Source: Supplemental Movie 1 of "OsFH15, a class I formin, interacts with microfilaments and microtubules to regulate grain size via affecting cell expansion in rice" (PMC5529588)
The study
The authors study OsFH15, a class I formin of rice (Oryza sativa), using mutant and overexpressing plants and test-tube assays with purified proteins, asking what it does to actin filaments and microtubules.

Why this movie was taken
It is part of the in vitro tests of how OsFH15 affects actin filament dynamics. There are no cells. Purified rabbit muscle actin (0.4 µM, 30% labelled with Oregon-green, shown green) polymerizes under total internal reflection fluorescence microscopy. FH1FH2 is a bacterially made, unlabelled fragment of OsFH15 containing its FH1 and FH2 domains. Four panels, left to right as labelled: actin alone; actin + 40 nM FH1FH2; actin + 100 nM FH1FH2; actin + 200 nM FH1FH2. A clock in each panel runs from 0 s to 1370 s. No scale bar is visible in the frames supplied, and the scale is not stated. Profilin is not listed as part of these reactions.

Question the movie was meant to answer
Does FH1FH2 change how actin filaments assemble over time, and does any effect depend on its concentration?

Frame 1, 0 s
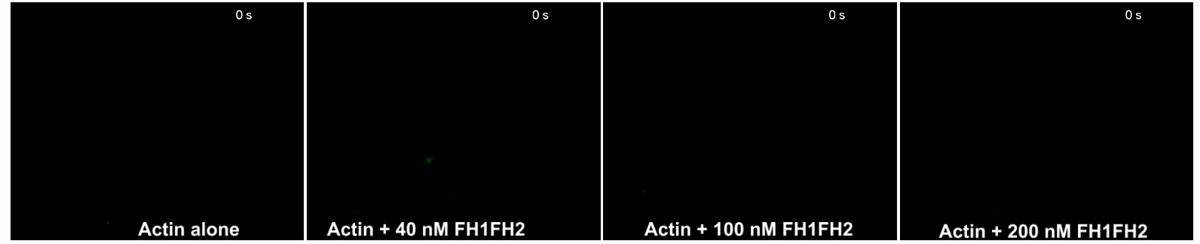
The actin here is still essentially all monomer, or in oligomers too small or too few to see: no panel holds a filament, and the lone speck in the 40 nM reaction and fainter ones elsewhere could be label aggregates as easily as seeds. TIRF excites only a thin layer at the glass, so labelled actin stands out once it is built into filaments held there.

Actin dimers and trimers fall apart quickly, so nucleation is the slow step. Once a nucleus survives, monomers add mainly at the barbed end. At 0.4 µM, actin is above the barbed-end critical concentration (about 0.1 µM for Mg-ATP-actin) but below the pointed-end one (about 0.6 µM), so growth should be slow and almost entirely from barbed ends.

In other formins, an FH2 dimer stabilizes nuclei, then rides the barbed end, often slowing elongation; FH1 recruits profilin-actin. With no profilin listed, this movie mainly tests FH2. Nucleation would give more, earlier filaments as the dose rises; barbed-end slowing or capping would keep them short; bundling would bring filaments together into brighter cables. Since all four reactions start nearly empty, later differences should reflect assembly during the recording rather than pre-existing filaments.

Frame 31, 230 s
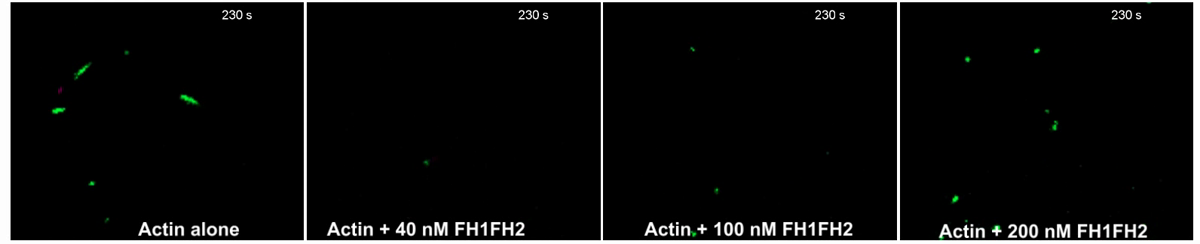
Actin alone has got past its slow nucleation step and is elongating. Faint spots, the first already there when the recording resumes at 80 s, have become three short filaments at 230 s, while two other spots have not lengthened. One filament changes orientation between 170 and 230 s, so it is probably held to the glass at only one or a few points and swings as it grows.

With FH1FH2, actin makes spots but no clearly elongated filaments. The 200 nM reaction also has spots by 80 s, no earlier than actin alone, and about seven at 230 s, hardly more than the six objects in actin alone; 100 nM has only a few. So no clear gain in nucleation shows yet, but the failure to elongate does, as expected if FH2 slows or caps barbed ends, although small aggregates would look similar. Several spots vanish, probably by leaving the thin TIRF layer, so counts are unreliable. At 40 nM, new spots appear only briefly and the original speck alone persists, without growing, which makes it more likely an aggregate or a capped seed.

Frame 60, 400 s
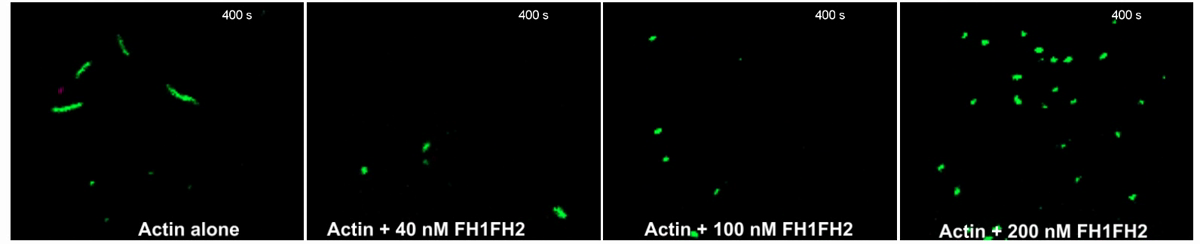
With 200 nM FH1FH2, actin now forms many more visible particles than in any other reaction: about eight at 330 s become about fifteen by 350 s and more than twenty by 400 s. Many appear already as bright as older ones, so some were probably nucleated in solution and then landed in the TIRF layer. Particles that stay put wobble but barely lengthen, as expected of short filaments with FH2 slowing or capping their barbed ends, though unseen filaments in solution could also be depleting monomer.

Actin alone shows the opposite balance: few nuclei, continued elongation. Two older filaments roughly double in length, and a spot from 230 s becomes a fourth filament, which also swings.

At 100 nM, spots come and go without a lasting rise. At 40 nM, new particles arrive, one slightly elongated, so the earlier near-absence there was partly delay. Increased nucleation is therefore convincing only at 200 nM so far.

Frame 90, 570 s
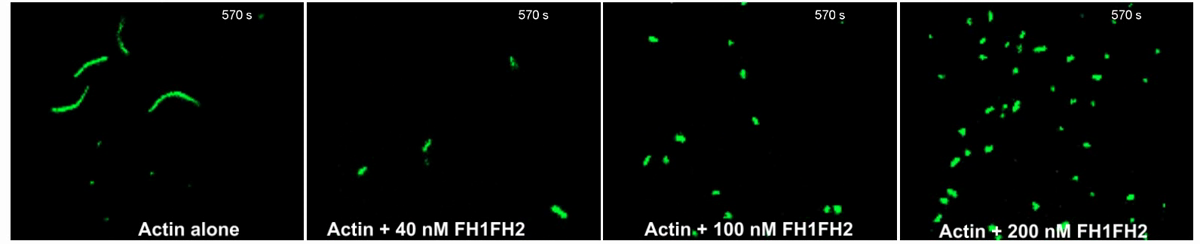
FH1FH2 now appears to raise the number of actin particles at 100 nM as well as 200 nM, with the lower dose lagging. At 100 nM, particles roughly double from about six to a dozen, and several hold their places once they arrive, so this is the lasting rise that was missing earlier. At 200 nM they climb from just over twenty to about forty. Many there shift or vanish while others arrive, so they are probably short filaments loosely held at the glass, and the larger clumps do not last as bundles. At 40 nM only a few short rods are present, no more than in actin alone, so the trend holds only from 100 nM upward.

Actin alone gains no clear new filament, but its existing ones lengthen about one-and-a-half to twofold. The longest bows into an arch around 510 s, probably thermal bending between attachment points. Its continued growth shows that monomer was still above the barbed-end critical concentration. The stubby FH1FH2 particles fit slowed or capped barbed ends, though at 200 nM monomer depletion by many nuclei could contribute.

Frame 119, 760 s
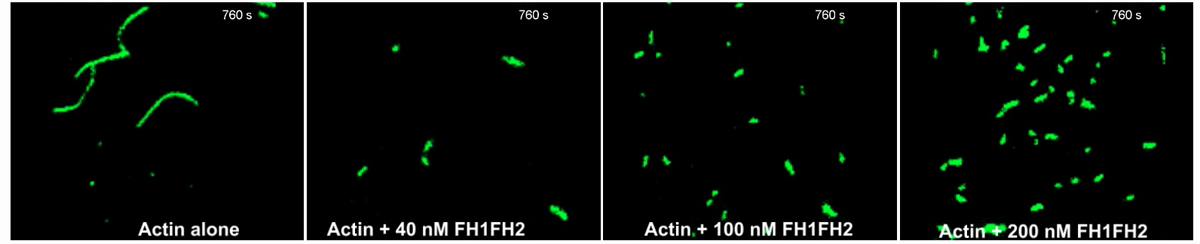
Actin alone keeps elongating, and each of its four older filaments now clearly grows from one end while the other stays put. Each gains a broadly similar length, as expected when one barbed end adds monomer at a roughly steady rate. Three have extended far enough to touch or cross, so their apparent branches are probably overlaps. Part of a fifth filament has come into view at the upper edge of the field, at about 680 s.

With 40 nM FH1FH2, a few anchored rods hold their places and most lengthen only slightly. The one that arrived late in the previous interval extends most, but from about 630 s at well under half the speed of filaments in actin alone. So few visible particles should not exhaust the monomer, making slowed or capped barbed ends more likely than depletion, unless many filaments remain unseen in solution.

At 100 nM, particle number rises only modestly amid turnover. At 200 nM, it levels near forty while many particles become larger. Nucleation may be slackening, or arrivals may now match losses. The enlargement suggests slow elongation or clustering; a chain at 760 s could reflect end-to-end joining or chance contact, and its persistence is untested.

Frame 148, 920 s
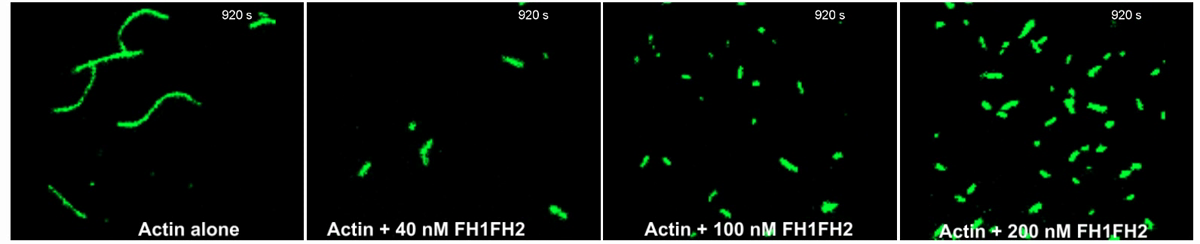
Actin alone is still elongating, so polymerizable monomer remains after 15 minutes. The upper filament extends into a hook and the separate arched one lengthens into an S, each from one end. Another grows past its contact with a neighbour, supporting the earlier reading of overlap rather than branching. The filament at the upper edge swings into view, then loses nearly half its visible length between 860 and 870 s, too fast for depolymerization, so its end probably lifted from the TIRF layer. Another long filament appears between 860 and 890 s with no visible growth phase, so it almost certainly formed in solution and then settled onto the glass. Visible counts therefore miss part of the population in any reaction.

At 40 nM FH1FH2, one anchored rod, almost static until 850 s, then lengthens by more than a third, while its neighbours gain little. A rod that starts late hints that the block on its barbed end is not permanent. Two neighbouring pieces become one bent rod, through slight growth, annealing or simple contact. At 100 nM, turnover brings little net gain. At 200 nM, particles remain most numerous, perhaps rising slightly, but touching rods repeatedly rearrange within tens of seconds. That argues against stable bundling here and makes the earlier chain more likely chance contact. Slowed or capped barbed ends still fit best, with depletion possible at 200 nM.

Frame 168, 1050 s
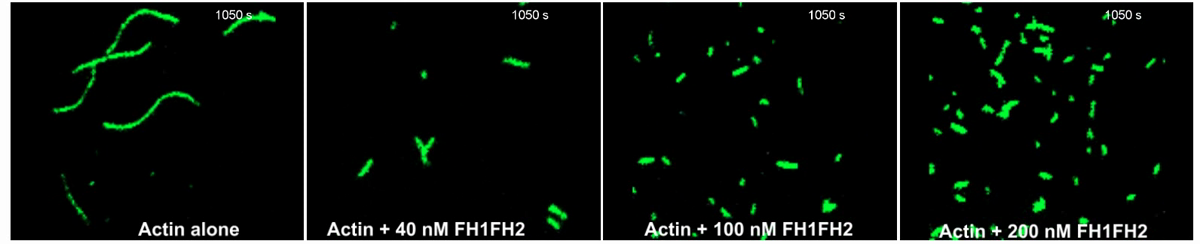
Actin alone is still adding subunits at a modest pace, so its monomer pool has not run down. The S-shaped filament and the crossing one each extend from one end, the S by roughly an eighth. The filament near the upper edge nearly doubles its visible length between 930 and 960 s, then lengthens slowly; since it had already been almost that long at 860 s, its free end probably swung back into the TIRF layer. The late-arriving filament swings and fades without clear growth, probably lifting partly out of that layer.

With 40 nM FH1FH2, some ends now elongate as fast as in actin alone. A third arm extends from the bend of the bent rod, mostly after 970 s, turning it into a Y by 1050 s. A new rod appears beside another at about 980 s and lengthens step by step, with a gap between them. Other anchored rods gain little. Formins are not known as branching nucleators, so the arm is probably a separate filament anchored at the junction. Fast and nearly static ends side by side suggest that some barbed ends are free while others stay capped or slowed by FH2.

At 100 nM, particle number shows no clear net gain; at 200 nM it rises modestly. There most contacts reshuffle, though one pair stays close throughout, so occasional sticking is possible but widespread bundling is not evident.

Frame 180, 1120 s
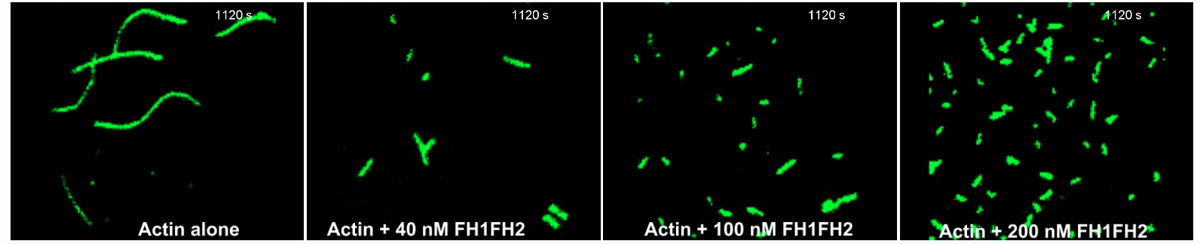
Actin alone is still elongating at an even pace. The hook, the S, the crossing filament and the one near the upper edge each advance from one end in small steps, by broadly similar amounts, as expected if their barbed ends draw on the same monomer pool. The crossing filament's tip swings and straightens as it grows.

At 40 nM, FH1FH2 leaves ends behaving differently side by side. The third arm of the Y and the new rod in the parallel pair keep lengthening, at about half the control speed or a little more, while the Y's other arm and the older anchored rods do not measurably change. Filaments sharing one solution cannot differ this much through monomer depletion, so the difference must lie at the ends themselves, probably whether FH2 occupies them.

At 100 nM, a rod pivots back and forth without lengthening, probably tethered at one point, while a smaller rod below it lengthens by about half. A nearby clump gains a rod-like arm between 1090 and 1100 s, too abruptly for subunit addition, so a rod probably landed or joined there; the arm remains at 1120 s.

At 200 nM, the particles are still the most numerous, with a modest rise. Most contacts reshuffle and the beaded row disperses by 1060 s, but one cluster persists while changing shape, suggesting local sticking or crowding, not ordered bundling.

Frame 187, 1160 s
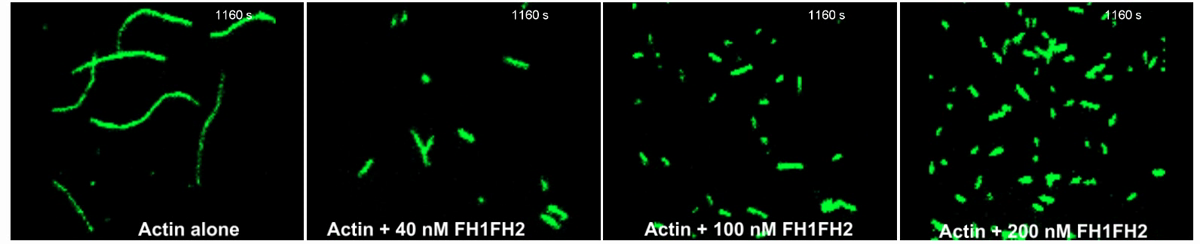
Actin alone has also been building long filaments out of view in solution. Another long filament appears between 1150 and 1160 s, already nearly as long as the S, so it must have settled onto the glass rather than grown there. The late-arriving filament swings and brightens again, consistent with more of it re-entering the TIRF layer. The older filaments gain only a little, mostly at the tips already growing.

No comparable long filament lands in any FH1FH2 reaction. At 40 nM, a newly arrived short rod reorients beside the persistent Y, whose third arm and the newer rod of the parallel pair keep extending. The absence of long arrivals modestly weakens the idea that long, unseen filaments are draining monomer there, although two such arrivals in actin alone make a small sample.

At 100 nM, the pivoting rod settles into one orientation with at most slight lengthening, while a smaller rod below it grows steadily. At 200 nM, short rods remain most numerous; one touching pair stays together while hinging, and the crowded cluster keeps changing shape, suggesting local sticking rather than ordered bundling.

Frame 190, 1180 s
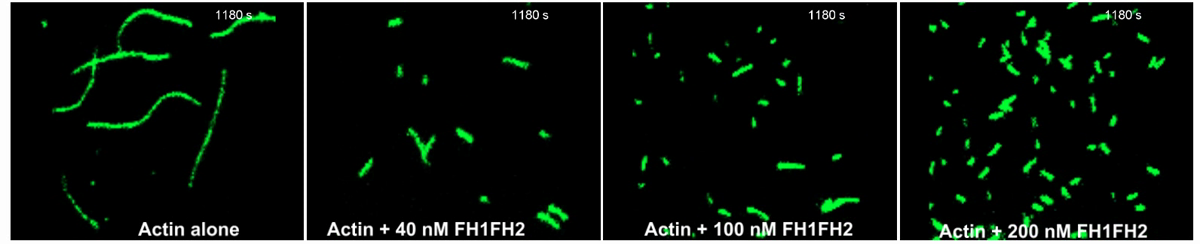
Actin alone adds very little length in these 20 s, about what its modest, steady elongation predicts. The filament that settled at 1160 s stays on the glass but straightens from a gentle S. This is thermal bending relaxing as it settles or reattaches, not growth, and its persistence supports a real landing. The late-arriving filament fades and becomes patchy again, probably because part of it has lifted out of the TIRF layer.

At 40 nM FH1FH2, a rod beside the Y shrinks to a thin upright sliver at 1170 s and is back near its former size and angle by 1180 s. That is far too fast for depolymerization and regrowth, so it probably tilted or swung on a tether, unless one rod replaced another. Apparent lengths of such short rods are therefore uncertain in single frames. The 100 nM reaction is essentially unchanged, its formerly pivoting rod now holding still.

At 200 nM, the touching pair seems to gain a third rod, then the group rearranges within 10 s, again favouring loose contact over ordered bundling.

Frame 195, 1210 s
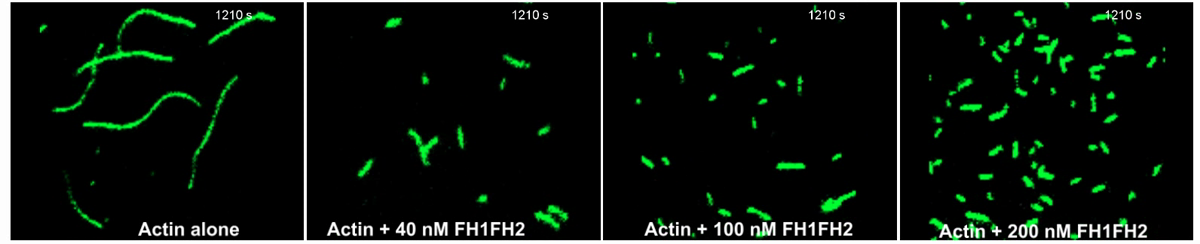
Actin alone keeps assembling slowly: the S, the hook and the two crossing filaments each advance a few percent or less, in small, similar steps and at the ends already growing. Monomer therefore still exceeds the barbed-end critical concentration. The filament that landed at 1160 s shows no clear growth. Its lower end stays fixed while its upper end undulates and swings sideways, so it is probably held near one end with the rest bending thermally. The late arrival fades again toward its free end.

At 40 nM FH1FH2, the rod beside the Y turns upright within 10 s and stays so. Its return to this pose in the same place favours one tethered rod pivoting over the replacement considered earlier. At 100 nM, a short rod likewise swings without lasting extension.

At 200 nM, the hinging group gathers into a loop-like cluster by 1200 s, then separates by 1210 s. A chain formed at 1200 s also breaks up. Both contacts were therefore reversible, although the more crowded cluster persists. Filaments remain numerous and short.

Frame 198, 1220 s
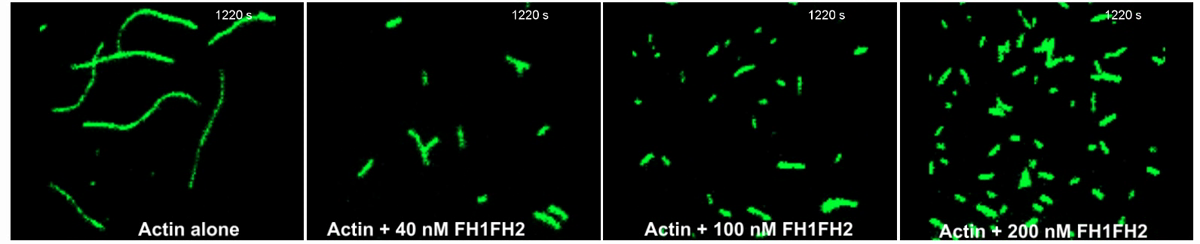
Short filaments with 200 nM FH1FH2 keep trading partners. Within 10 s an L-shaped pair loses one arm while a neighbouring rod becomes a compact triangle, perhaps because that arm swung across to it. Nearby, a small cluster forms where a bent rod lay, as an adjacent rod leaves its place, and a touching pair separates. Such fast exchange fits loosely tethered filaments colliding, not new assembly or ordered bundling, and the triangle's persistence is untested.

At 40 nM, a rod gains a side arm as a small neighbour disappears, so that neighbour probably swung into contact; branching would not happen this abruptly. At 100 nM, a short rod lands, and the clump's arm swings down into line with it, supporting a joined or touching rod over growth.

Actin alone gains no measurable length. The late-arriving filament straightens and brightens along its full length, so its earlier fading was lifting from the TIRF layer, not depolymerization. The filament that landed at 1160 s again pivots about its lower end.

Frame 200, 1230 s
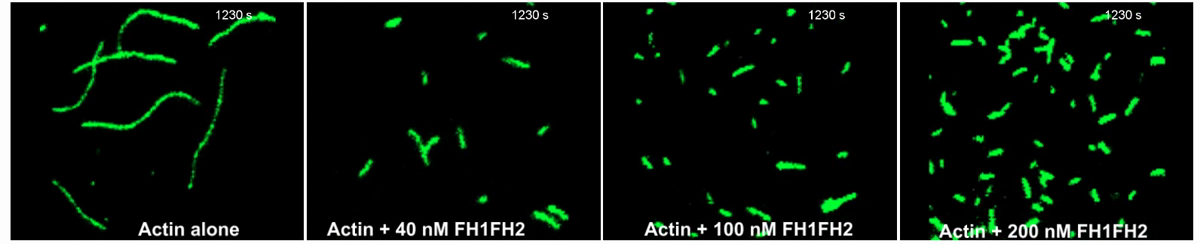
Loose contacts between short filaments at 200 nM FH1FH2 keep coming apart as fast as they form. The triangle seen at 1220 s is reduced to a narrow upright rod, so it was a passing contact. The small three-armed cluster becomes two rods lying nearly end to end, and part of the persistent crowded cluster opens into a T with a separate piece nearby. Two isolated rods disappear while a horizontal rod and a larger bent, probably two-rod, object appear close by. Swinging, landing and detachment can all do this in 10 s, whereas assembly at this actin concentration cannot.

At 40 nM, the rod loses its new side arm and a small particle is again visible nearby, which supports reversible contact over branching; the Y persists. At 100 nM, the clump's arm tilts back up, so any joint there is flexible.

Actin alone shows no measurable elongation in this interval, and the filament that landed at 1160 s only bends slightly.

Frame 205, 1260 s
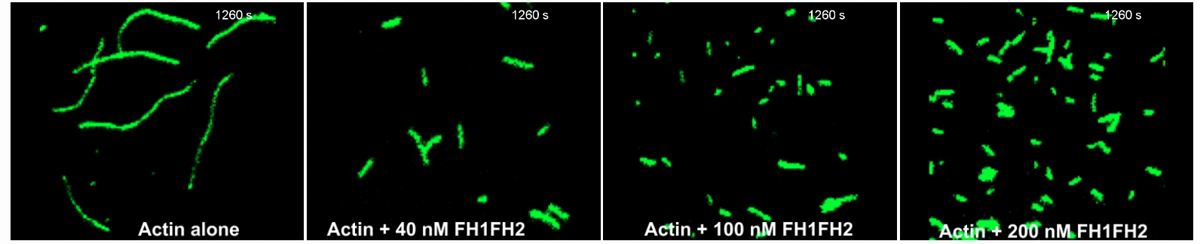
With 200 nM FH1FH2, short actin filaments now gather into compact clumps, one of which lasts longer than most earlier contacts. The two rods that lay nearly end to end fold into a clump by 1240 s, which is still there, slightly larger, at 1260 s. A second clump forms between 1250 and 1260 s where a rod lay, just as its neighbour disappears, so the neighbour probably swung or drifted onto it; subunit addition is far too slow. Nearby, two rods stay in contact while changing from a bent chain to a triangle. This modestly strengthens the case for local sticking, but these irregular clumps are not aligned bundles, and the newest is untested. Other rods still leave and land.

At 100 nM, rods land or swing beside an upright one and the clump's arm flexes again. At 40 nM, a rod above the Y that had been almost static since 1050 s begins to lengthen, and the Y's second arm, which was the slower one, also extends while its faster arm has stopped. Such stop-and-go fits FH2 leaving and rebinding barbed ends.

Actin alone elongates too little to resolve clearly: the S loses its downward bend, the filament that landed at 1160 s flexes at its free upper end, and the late arrival curves and fades, all consistent with thermal motion.

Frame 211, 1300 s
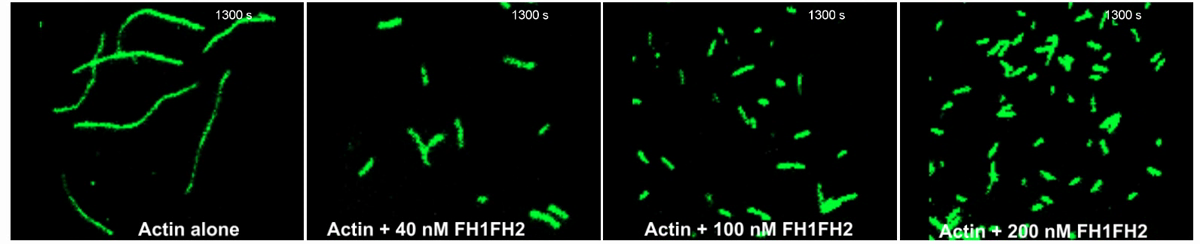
Actin alone is still elongating this late: over 40 s the hook, the crossing filament and the one near the upper edge each advance a few percent or less, in small successive steps at the ends already growing. Monomer is therefore still above the barbed-end critical concentration. The filament that landed at 1160 s dims and shortens at its free upper end at 1270 s, then recovers, so that end probably lifted from the TIRF layer; its lower end has begun to creep outward, probably growth.

At 200 nM FH1FH2, the two compact clumps prove to be a few short filaments in flexible contact. One opens into two rods by 1270 s, regathers, then lines up with a lower rod into a chain by 1290-1300 s; the other persists but separates into visible pieces. End-to-end contact could allow annealing, but this chain is too new to tell.

At 100 nM, the clump gains a second arm by 1290 s, making a V, probably through a landed or swung rod. At 40 nM, the rod nearest the top of the field lengthens by about a fifth or more and the upright rod beside the Y also extends, each at about the control speed, and the Y's second arm advances too. Its first arm, a rod in the parallel pair that had been growing, and others stay constant. Fast and paused ends in one solution fit reversible capping by FH2, not a uniformly low monomer level.

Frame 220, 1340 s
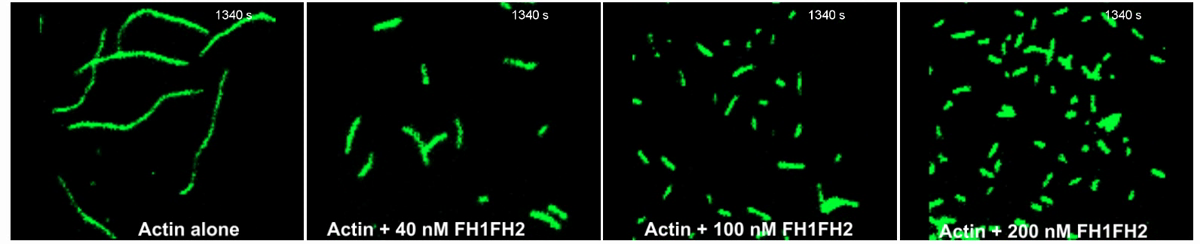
Actin at 40 nM FH1FH2 has been forming filaments in solution too, but short ones: a rod absent at 1300 s appears already long by 1310 s, left of the Y. It must have landed, and it then gains about a tenth in 30 s, a pace like that of free ends in actin alone. It is a little longer than most neighbours but far shorter than the filaments that settled in actin alone. The Y's first arm, paused since about 1170 s, resumes growth, and several other rods extend as well. Ends that pause and restart fit FH2 capping them and then letting go, and their speed shows that monomer is not scarce there.

At 200 nM, the end-to-end chain comes apart by 1310-1320 s, so its rods had touched rather than annealed. The two compact clumps persist while changing shape, and a three-armed cluster splits at 1320 s and regathers. Local sticking remains possible, but filaments do not align. The V at 100 nM also persists and flexes.

In actin alone, the hook, crossing and upper-edge filaments still advance a few percent at their growing ends. The filament that landed at 1160 s extends a curved tip from its lower end, which is probably its growing barbed end.

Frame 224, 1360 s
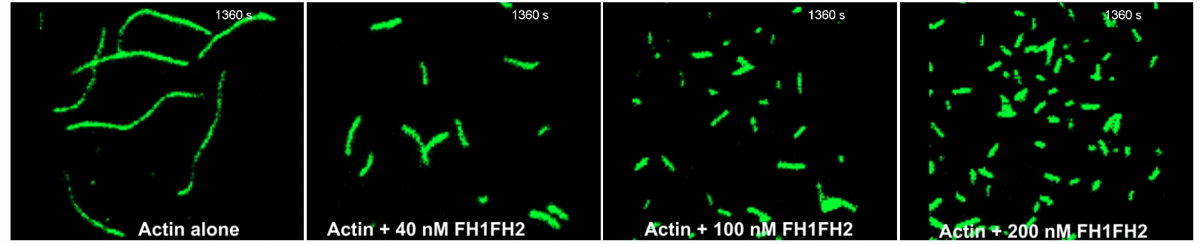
Near the end of the recording, actin alone remains a few long filaments, while FH1FH2 still leaves actin as rods, most numerous at 200 nM and longest at 40 nM. Growth in actin alone is barely resolvable over 20 s: at most the hook's free end advances slightly. The S swings its tip down and back. The late-arriving filament curves as its lower end reaches farther along the glass within 10 s; that is faster than subunit addition, so it mostly shifted or settled, although this end has also crept outward since it landed.

At 200 nM, a bridged group of rods separates at 1350 s and regathers by 1360 s, while a V comes apart. One compact clump opens into an angled pair and closes again; the other persists and gains a protruding piece. Repeated regathering at the same sites fits tethered neighbours colliding or weakly sticking, without ordered bundling.

At 100 nM, a second rod joins another into an untested V. At 40 nM, the Y's first arm, the rod left of it and the one near the top of the field each gain a little, close to the limit of what 20 s can show, while the parallel pair stays fixed. That mix still favours barbed ends that FH2 caps reversibly.

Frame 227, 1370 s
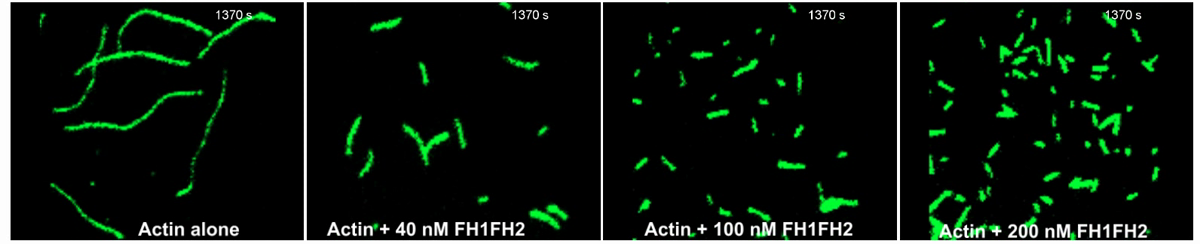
The recording ends with short actin filaments at 200 nM FH1FH2 still exchanging contacts. Within 10 s one compact clump opens into separate angled rods and the other loses its protruding piece, while rods near the lower edge gather into a larger, irregular cluster. Others leave or land. This is too fast for assembly and fits tethered filaments colliding, perhaps weakly sticking, without ordered bundling. At 100 nM the new V comes apart, so it was a passing contact. At 40 nM the Y and anchored rods show no growth that 10 s could resolve.

Actin alone shows no measurable growth; the late arrival swings its upper end outward and straightens, a thermal motion.

Across the movie, FH1FH2 raises visible filament number at 100 and especially 200 nM, consistent with dose-dependent nucleation. Filaments stay far shorter than in actin alone at every dose, but rods at 40 nM end roughly twice as long as those at higher doses, because some grew in bursts near the control speed between pauses. Reversible capping by FH2, relieved more often at low dose, explains this most simply. Turnover at the glass limits exact counts, and without profilin FH1's contribution is untested.

